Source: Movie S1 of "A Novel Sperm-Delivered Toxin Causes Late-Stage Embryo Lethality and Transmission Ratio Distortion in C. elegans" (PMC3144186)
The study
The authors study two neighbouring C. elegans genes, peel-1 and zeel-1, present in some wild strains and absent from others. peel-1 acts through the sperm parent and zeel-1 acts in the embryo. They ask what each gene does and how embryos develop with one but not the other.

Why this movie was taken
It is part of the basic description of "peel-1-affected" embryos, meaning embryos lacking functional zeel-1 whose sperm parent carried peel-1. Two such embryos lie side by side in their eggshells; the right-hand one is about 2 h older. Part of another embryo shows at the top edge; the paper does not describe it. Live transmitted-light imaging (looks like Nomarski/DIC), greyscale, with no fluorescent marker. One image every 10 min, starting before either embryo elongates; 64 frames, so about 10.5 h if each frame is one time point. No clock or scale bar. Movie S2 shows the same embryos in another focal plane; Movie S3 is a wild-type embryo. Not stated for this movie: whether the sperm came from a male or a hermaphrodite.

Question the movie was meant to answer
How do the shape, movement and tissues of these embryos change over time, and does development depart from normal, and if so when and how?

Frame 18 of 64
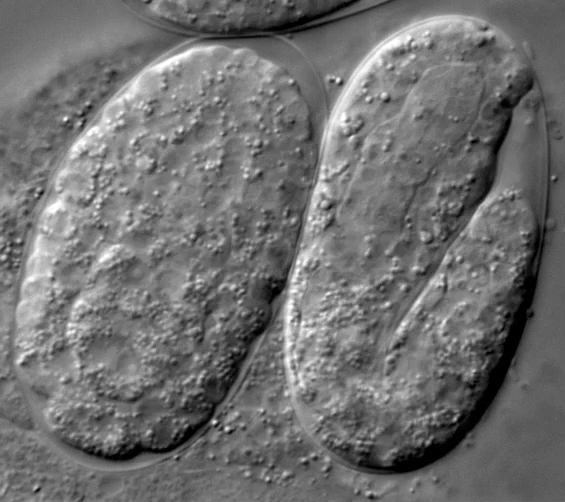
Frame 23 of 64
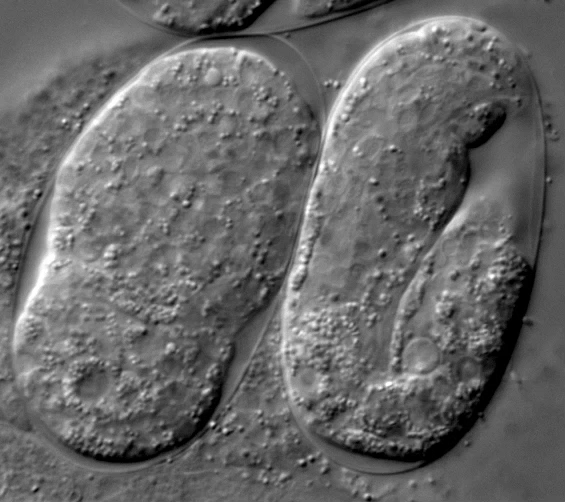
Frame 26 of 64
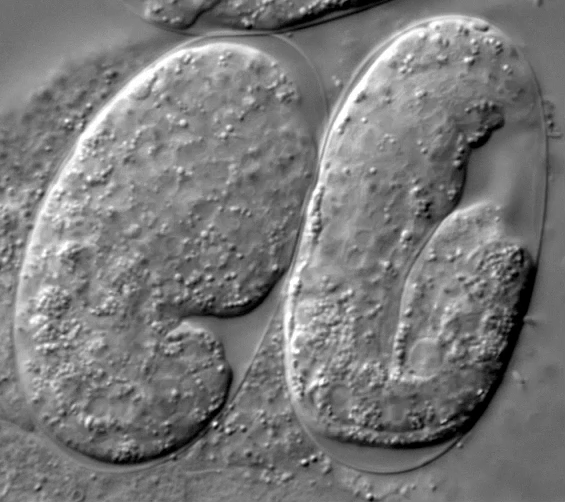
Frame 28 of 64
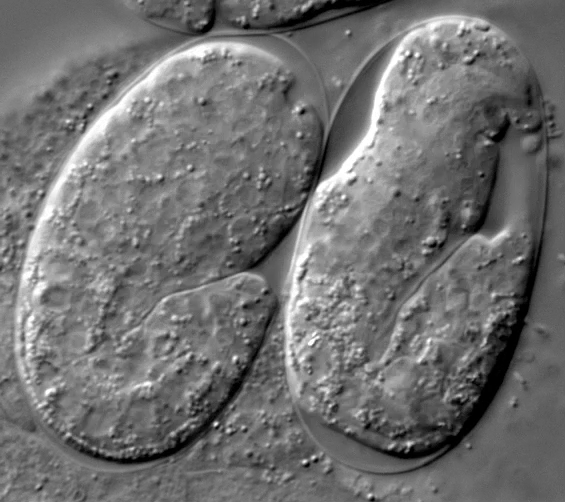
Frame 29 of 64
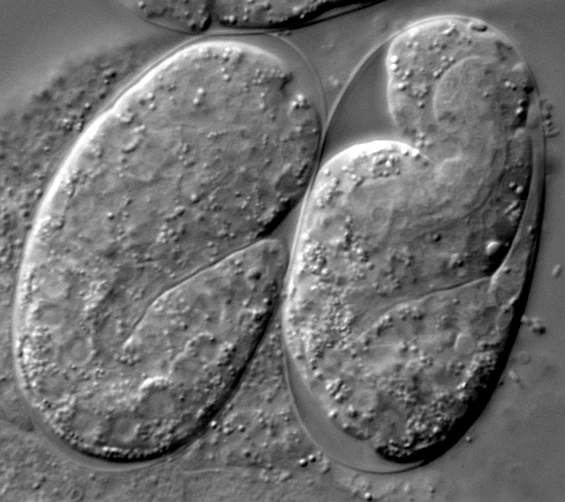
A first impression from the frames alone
Both embryos lose length at nearly the same fold stage, about 2.7 h apart, and the ventral head buckles only afterwards. Seen: the older tail lies far along the ventral body in frame 15, has withdrawn by frame 17, and the ventral head turns into a knob and groove only in frames 18-20. The younger tail advances to frame 31, has drawn back in frame 33, and its ventral head indents clearly by frames 37-38. The order is shared: tail recoil first, head buckling next, at a similar ventral-head site. Known: circumferential squeezing drives early elongation, and muscle is needed past about twofold. Inference: an elastic recoil may come first, with head lobes following from lost tension or lost support by the tail. A stage-linked event, such as a cell type becoming sensitive to the toxin or a failure to lock in epidermal shortening, fits better than damage timed from fertilisation or from the start of imaging. Only two embryos, and roll or focus could mimic recoil.

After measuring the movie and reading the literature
Tail recoil: focus effect in one embryo
In these dying worm embryos the tail seems to spring back before the head buckles, but a second focal plane shows that one of the two tails was still reaching forward out of focus, and the other cannot be decided.

The limits come first. There are two embryos and two focal planes; body length was not measured and cannot be in 3D. The claim of a shared tail recoil is contradicted in one embryo and undecided in the other.

A worm embryo lengthens inside a rigid shell, so its tail must slide past its head at about two-fold. In Movie S1 the older tail reaches y about 148 px in frame 15 and its sharp edge then sits near 200; the younger edge falls back to about 225-235 in frames 33-34. The appearance is thus real in both.

Movie S2 films the same embryos in a nearer plane, one frame late. When the younger tail looks withdrawn in S1, S2 shows it as a thin whip reaching y about 130 and then 105. In-focus texture there is 5.9-11.4 in S1 frame 34 but 32-42 in the matching S2 frame. A frame later it re-enters the S1 plane, further forward than before. This tail left focus; it did not spring back. The paper's legend says S2 highlights thinning of this tail.

The older tail is different. S2 does not resolve it. I had used soft shading in the gap as a sign of an unfocused tail, but that test failed its positive control and the shading mostly looks like edge halo. A focused body near the head in frame 18 may be the tail tip or a head bleb. Real shortening remains possible here (about 0.4).

In both embryos the posterior surface later lifts from the shell, at frames 23 and 40, with S2 agreeing roughly. Head notches or lobes are visible earlier, by frames 18-19 and 32-36, judged by eye. Head change before compaction is therefore seen in 2 of 2, though lift-off is only a surface proxy and the cause is untested.

The shared delay is ordinary: 17 frames between lift-offs against an age gap of about 16-18 frames, although some template matches gave 19-24. It argues against timing from the start of imaging, but cannot separate stage from time since fertilisation.

The source paper already reports two-fold arrest, then inward compression with flaccid head and tail, and Figure 4D notes longitudinal shortening; Figures 5 and S6 add no shape order. Attachment mutants show two-fold arrest, deformed head epidermis or partial retraction. What is left as new is only the head-before-lift-off order in two embryos. The shared recoil-then-buckling order is not supported.

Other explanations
1. Real recoil, then head buckling. FOR: tail edge retreats in S1 in 2 of 2; in the older no plane shows the tail further forward except the ambiguous frame-18 body, and the order there is tail first (16) then head (18-19). AGAINST: younger tail advances in S2. Likely 0.05 younger, 0.4 older, under 0.05 as a shared order.
2. Roll of tail or body changes the optical section. FOR: structures enter and leave both planes; the wild-type tail also changes plane. AGAINST: nothing separates it from the best explanation for the tail; the main fold keeps its shape. 0.3 as contributor.
3. Lost tail support lets the head buckle. FOR: lobes face the gap; possible in the older. AGAINST: younger lobes form while the tail lies beside them (S1 35-37). 0.1.
4. Timing from the start of imaging. AGAINST: event interval 17 frames, age gap about 16-18. Stage and fertilisation age cannot be separated, since both embryos develop at similar rates.

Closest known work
PMC3144186 (opened): nearest, the same embryos; already reports two-fold arrest then shortening and flaccid head and tail. Left over: only the order of head lobes before posterior lift-off in two embryos.
PMC2553197 (opened, passages): vab-19 stops within 5-10 min of two-fold; vab-19 eps-8 has detached muscles and deformed head and tail epidermis; eps-8 elongates to 2.5-3-fold then partly retracts. Same class of phenotype, different cause.
PMC11189629 (opened, passages): models retraction with pak-1 mutation and two-fold arrest without muscle; no head lobes in the passages read.
PMC12136403 (opened, passages): PEEL-1 with PMPL-1 lets ions through and swells cells; mechanism, not shape order.
PMC5769628 (opened, word search only): nothing on retraction order found.

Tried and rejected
Gap-relief slope as a sign of an unfocused tail: rejected, failed positive control and mostly explained by edge halo. Darkest-edge tracing of the younger head: too noisy to date the notch. Template matching: 16-18 frames for older frames 9-11, but 19, 21, 17, 24 for frames 8, 12, 13, 14. Gradient registration of planes failed; low-pass worked. Sampled stage drift about 2 px vertical and 4 px sideways in frames 13-45, and no duplicated frames. The viscoplastic-lock paper was not found.

